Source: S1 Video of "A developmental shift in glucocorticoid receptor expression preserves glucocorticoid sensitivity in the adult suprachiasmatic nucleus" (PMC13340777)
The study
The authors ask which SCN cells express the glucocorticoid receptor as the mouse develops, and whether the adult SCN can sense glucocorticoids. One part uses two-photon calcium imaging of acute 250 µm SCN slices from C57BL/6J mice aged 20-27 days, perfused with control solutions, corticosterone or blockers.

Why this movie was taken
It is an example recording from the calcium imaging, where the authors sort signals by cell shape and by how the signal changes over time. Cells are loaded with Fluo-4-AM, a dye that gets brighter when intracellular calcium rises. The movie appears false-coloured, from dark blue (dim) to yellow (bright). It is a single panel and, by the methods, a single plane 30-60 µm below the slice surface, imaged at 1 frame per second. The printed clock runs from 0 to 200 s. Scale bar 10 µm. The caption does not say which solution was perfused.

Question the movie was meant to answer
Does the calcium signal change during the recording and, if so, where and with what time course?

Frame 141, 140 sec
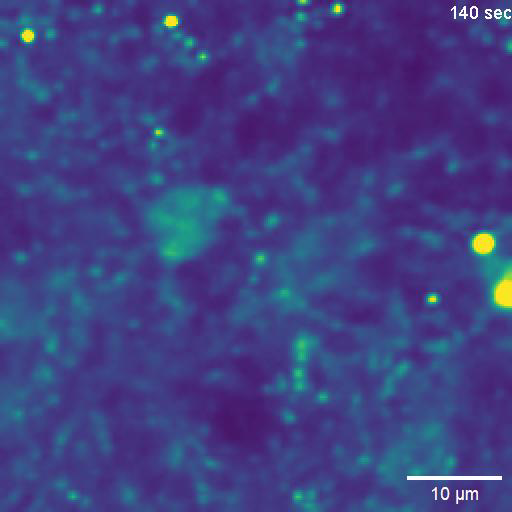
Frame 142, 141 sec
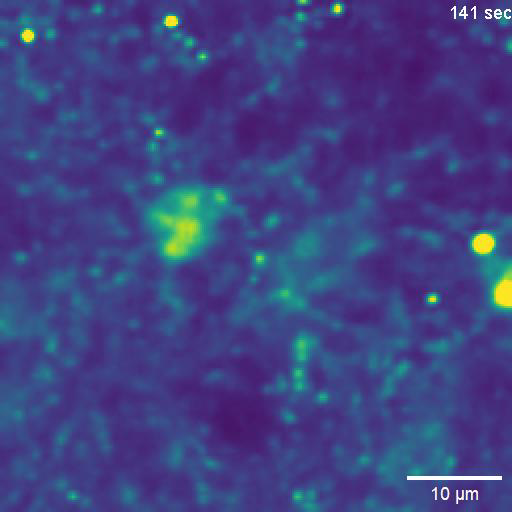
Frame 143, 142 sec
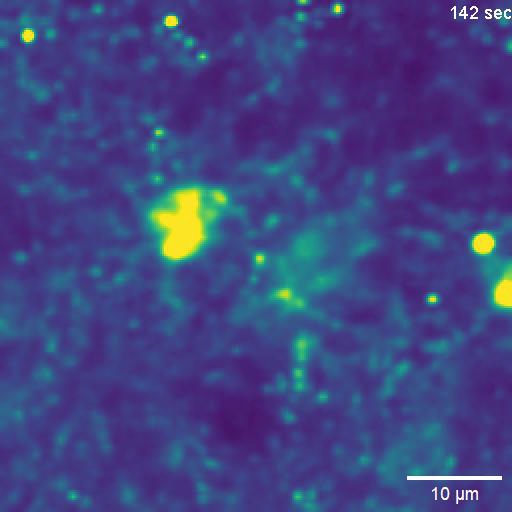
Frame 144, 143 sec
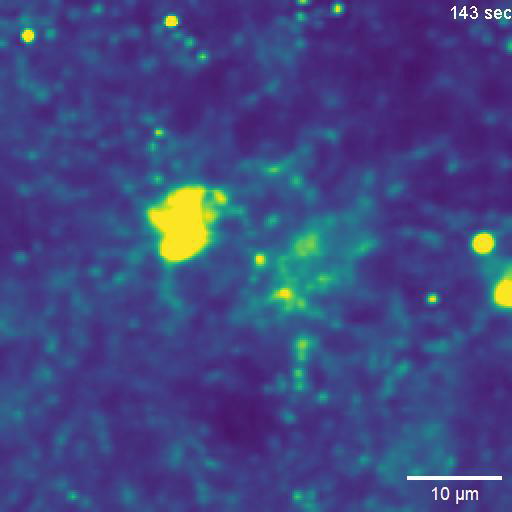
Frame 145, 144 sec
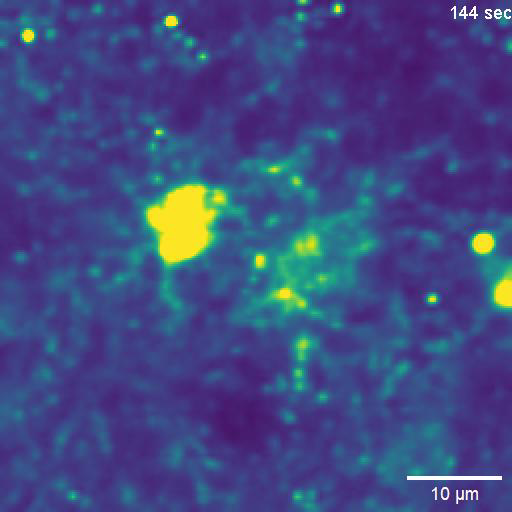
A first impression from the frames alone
The same cell produces two different kinds of calcium rise within about 30 s. Seen: the first event is abrupt, reaching its peak in about 5 s. It begins at the angular process and looks punctate at 143-144 s, with bright points scattered through the mesh. The second ramps over nearly 20 s from about 155 s, looks smooth and diffuse, and centres on the profile with no clear leading process. Inference: the first may be process-initiated release at clustered sites, perhaps driven from outside the cell. The second may be weak IP3 production or store-operated entry after partial store loss. Changing both texture and order argues against one mechanism simply scaled down.

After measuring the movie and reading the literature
One cell's second calcium rise starts elsewhere, slowly
In a slice of the brain's clock, one astrocyte-like profile brightens twice within 30 seconds, first abruptly and led by its lower part, then by a slow ramp led by its upper part; this is one example only, whether the profile is a single cell is unproven, and nothing shows two separate mechanisms.

What counts against the claim comes first. This is 1 profile and 2 events. The order reversal was not seen in S2, where domain A kept its order in 3 of 3 events and domain B in 2 of 2. Before the events the angular process and south-west mesh fluctuate together (r 0.92) but not with the soma-like spot (r 0.04 and 0.05), so the profile may be two overlapping cells or independent domains. The tests that would identify a mechanism, calcium-store, entry and receptor manipulations, cannot be run here.

What is seen is this. Beside a bright cell, about 13 um away, a fainter branched profile brightens twice. The first rise goes from near baseline at 139 s to its peak at 145 s and is gone by about 153 s. The second climbs slowly, accelerates after about 166 s and peaks at 174 s. Its steepest relative rise is about half that of the first, yet it reaches 89% of its height.

In event 1 the angular process and east mesh lead the soma-like spot by about 0.4 s at half-rise; in event 2 the spot leads them by about 1.4 to 2.6 s. Across 22 blocks the two onset orders are anticorrelated (rho -0.55, p 0.0095), running from lower to upper and then from upper to lower. The reversal also holds between the spot and the east mesh, which fluctuate together beforehand (r 0.52). Two corrections apply: a second lower spot is as early as the angular process in event 1, and the upper-right mesh is as early as the soma in event 2. Drift, focus and spill do not explain this.

The texture contrast is weak: 0.11 against 0.10, with 14 against 8 bright points, about what a blur below one native pixel would do. The frames were denoised by a neural network.

As to meaning, a different starting zone and slower approach need not mean a different calcium source. A slow IP3 rise that becomes regenerative would suffice in principle. Store-operated entry alone fits poorly with an accelerating ramp and sharp peak, but a lingering tail leaves room for it. All of this is inference.

Fig 6c shows this field and the neighbour at 5 s, but plots one event with a long decay. The second event is not described in the text read. Variable spikes are already reported in Fluo-4-loaded SCN slices, where the dye provokes spikes and most active cells were neurons.

Verdict: a real, modest reversal in one profile, probably a new case of known variability.

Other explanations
1) Two overlapping cells or processes, each leading one event (about 28%). For: independent baseline fluctuation of the angular process/south-west mesh and the soma-like spot; different decay, soma 50% decay 3 then 7 s and mesh 4 then 3 s. Against: joint participation in both events; reversal holds within the baseline-correlated soma/east-mesh group. Independent microdomains of one cell would also give the low correlation. Not excluded.
2) Different calcium sources, release then store-operated or other entry (about 10%). For: slow onset after a first event; soma tail above baseline to 200 s. Against: accelerating ramp, similar-sized sharp peak. Untested.
3) Dye-induced or neuronal Fluo-4 spikes as the main account (about 10%). For: Fluo-4 AM/BAPTA loading induced spikes in SCN, and 76% of active cells there were neurons. Against: branched mesh-like profile; lower dye concentration, 2 v 20 uM. No marker in this movie.
4) Focus, drift, bright-cell spill or processing (about 2% for order and time course). Against: checks. But SUPPORT denoising and about 4.2-fold upsampling from 0.444 um pixels could explain much of the texture difference: blurring event 1 by sigma 1.5-2 px gives contrast 0.097-0.090 and 11-9 spots.

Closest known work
Nearest: PMC2835761 (passages opened), Fluo-4 AM in acute SCN slices; spike width and interval 'both varied significantly in time and from one cell to the other'. Same tissue and dye, variable events. Differs: rat, mostly neurons, no onset maps, and concludes that the dye induces the spikes. Left as new: one profile with the starting zone reversed between consecutive events.
PMC5660282 (passages opened): ATP-evoked astrocyte responses in mouse cortical slices; kinetics vary between cells and trials; IP3 time course and fluxes explain response types. Differs: evoked, cortex, no onset reversal in passages read.
PMC3893197 (passages opened): slow spontaneous oscillations in striatal astrocytes and neurons, mainly IP3-dependent store release; no within-cell onset comparison in passages read.
PMC387267 (passages opened): Fluo-4 spikes and plateaus in cortical astrocytes in vivo, somatic ROIs.
PMC11089000 (abstract only): conditional propagation from processes to soma in hippocampal astrocytes.

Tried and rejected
Duplicate or spliced frames, drift and focus, bleed from the bright cell, which falls during event 2. Baseline bias: the pre-event baseline exaggerated the soma lead (soma 80 v 70 units at the trough); repeated from the trough, the reversal survived, smaller. 'Punctate v smooth' as a strong contrast: not supported. 'Weak' second event: rejected. Exclusive start at the angular process: rejected. Test of one-unit identity by baseline fluctuation: came out partly against one cell. Test of order reversal in S2: negative in 2 of 2 domains, 5 events. Separate fast and slow classes in S2: no evident separation. Against my reading as well: the north-east mesh order relative to the soma in event 2 and the south-west mesh in event 1 are unresolved. Literature searches: checks.

